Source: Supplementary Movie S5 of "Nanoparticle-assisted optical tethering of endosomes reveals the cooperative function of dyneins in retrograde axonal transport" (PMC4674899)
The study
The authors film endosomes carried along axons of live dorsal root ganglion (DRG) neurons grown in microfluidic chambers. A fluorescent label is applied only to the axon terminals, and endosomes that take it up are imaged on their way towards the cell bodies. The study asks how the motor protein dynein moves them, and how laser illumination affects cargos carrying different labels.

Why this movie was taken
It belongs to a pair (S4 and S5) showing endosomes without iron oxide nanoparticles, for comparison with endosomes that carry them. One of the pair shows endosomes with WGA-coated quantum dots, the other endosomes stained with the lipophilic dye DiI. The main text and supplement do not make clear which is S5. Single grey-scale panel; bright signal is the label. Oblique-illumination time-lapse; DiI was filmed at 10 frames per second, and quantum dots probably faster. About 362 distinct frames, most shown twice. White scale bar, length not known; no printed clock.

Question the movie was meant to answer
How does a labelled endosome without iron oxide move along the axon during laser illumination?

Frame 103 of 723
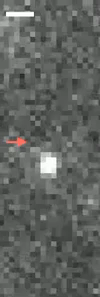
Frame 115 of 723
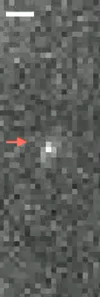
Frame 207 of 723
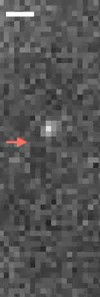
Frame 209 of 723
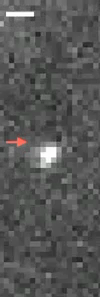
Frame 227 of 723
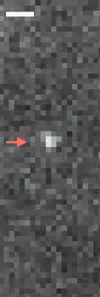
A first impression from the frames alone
An endosome without iron oxide goes through about fifteen pull-stall-release cycles at one site. The cargo is hauled forward, slows, stalls near or up to half a scale bar past the arrow, then falls back about 0.5 to 1.7 scale bars. Most of each fall usually happens within one exposure (frame 101 to 103, 207 to 209, and the release caught at 239). The retreats are several times faster than the forward runs and point back toward the entry side every time. Ordinary pausing or kinesin reversals would not be expected to repeat so stereotypically. Inference: a dynein team repeatedly loads an elastic restraint and detaches together. The background gives no reason for an endosome without iron oxide to be held like this. A stretched membrane link and a force from the illumination both remain possible.

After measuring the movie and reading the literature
Tethered endosome snaps back sixteen times
One dye-stained endosome in an axon was pulled forward, slowed and snapped back 16 times at one spot before escaping, which the source paper already shows, plots and explains as an elastic tether resisting dynein motors.

What could not be tested comes first. The movie has no laser-off period, no motor inhibitor and no fast filming, so it shows a motion and not its cause.

The motion is real. One endosome enters from the bottom, slows, and falls back 16 times between frames 101 and 637 before leaving at the top. A second tracker also counts 16. All 16 falls point to the entry side. Their size is 0.31 to 1.71 scale bars. The forward run slows before the fall in 15 of 16. The largest step of the fall is at least 2.7 times the fastest forward step of its cycle in 15 of 16; the exception is the small fall at 493. "Within one exposure" holds for 10 of 16. Six falls are spread over more frames, and their steps are irregular rather than a clean decay.

The same saw-tooth appears in the two other jump movies opened: S3 (iron oxide, 16 back-steps) and S4 (quantum dot, 13). In free-transport movies the same detector finds it in 0 of 9 tracks in S2 and 3 of 24 in S1. The three look like linking swaps in a crowded field, but I did not prove that.

The paper reports all this. The text says quantum-dot and DiI endosomes rarely jump, under 6%, citing Movies S4 and S5. The supplement cites Movie S5 for endosomes that resume transport after a series of jumps. Supplementary Fig. S5b plots a DiI endosome. Its eight jumps fall on this movie's first eight at 0.101 s per file frame, within 0.11 s. It is the same endosome, so S5 is the DiI movie. The last four S4 intervals fit the quantum-dot trace in Fig. S5a. The movie numbers in that legend are off by one.

The mechanism is also the paper's: dyneins stretch a tether, stall, detach and recoil. Its support is mainly fast filming of iron-oxide endosomes. This movie agrees with it in most cycles, while growing steps in three slower falls (347, 443, 519) do not look like a single passive recoil. Kinesin could contribute there. An optical force is unlikely, given a broad beam and no reported dependence on power. Stretching of the endosome accounts for under 4% of a jump. The nature of the tether is open by the authors' own account.

The spot brightens at each fall, probably because the track changes depth; this is inference.

The nearest paper opened is the source itself. Nothing of substance is left as new: eight unplotted falls in one endosome. Interest is low.

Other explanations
Kinesin-driven reversals: about 12% for the falls as a whole; they may contribute to the 6 slower falls and the small one at 493, whose largest step is only 1.1 times its fastest forward step. The paper admits small jumps are hard to tell from kinesin reversals. Against: falls of about 1.4 um within one distinct image interval, >=7 um/s, if the bar is 1.5 um and the interval 0.2 s (both inferred from matching Fig. S5b). Membrane link to something unlabelled: a form of elastic restraint, not excluded, about 10% within the main reading. Stretching of the endosome itself: <4% of jump size in the paper's own DiI data, N=31 (Fig. S6). Optical force from the beam: <2%; collimated beam waist about 120 um, no power dependence 1.4-114 W/cm2 reported. Drift or splicing: <1%; jump times match the published trace.

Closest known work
PMC4674899 (opened; the source): same endosome, phenomenon and explanation. Left over: the eight later falls, which add nothing of kind. PMC3407799 (opened): added hydrogen peroxide inhibits axonal transport of mitochondria and Golgi vesicles, anterograde more than retrograde; related to the oxidation idea, and no repeated snap-back in the passages read. The source also says rare jumps were reported for melanosomes, quantum-dot EGF endosomes and quantum-dot NGF endosomes; I did not open those papers, and searches did not return them.

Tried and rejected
Noise, drift, splicing and repeated frames. Optical trapping. A phenomenon special to S5: it is in S3 and S4 and in Fig. S5b. A clean negative in S1: not obtained, 3 of 24 tracks flagged. A clean recoil decay in the slower falls: not found. Brightness that varies with position: probably depth, not pursued. Five literature searches found nothing closer than the source.

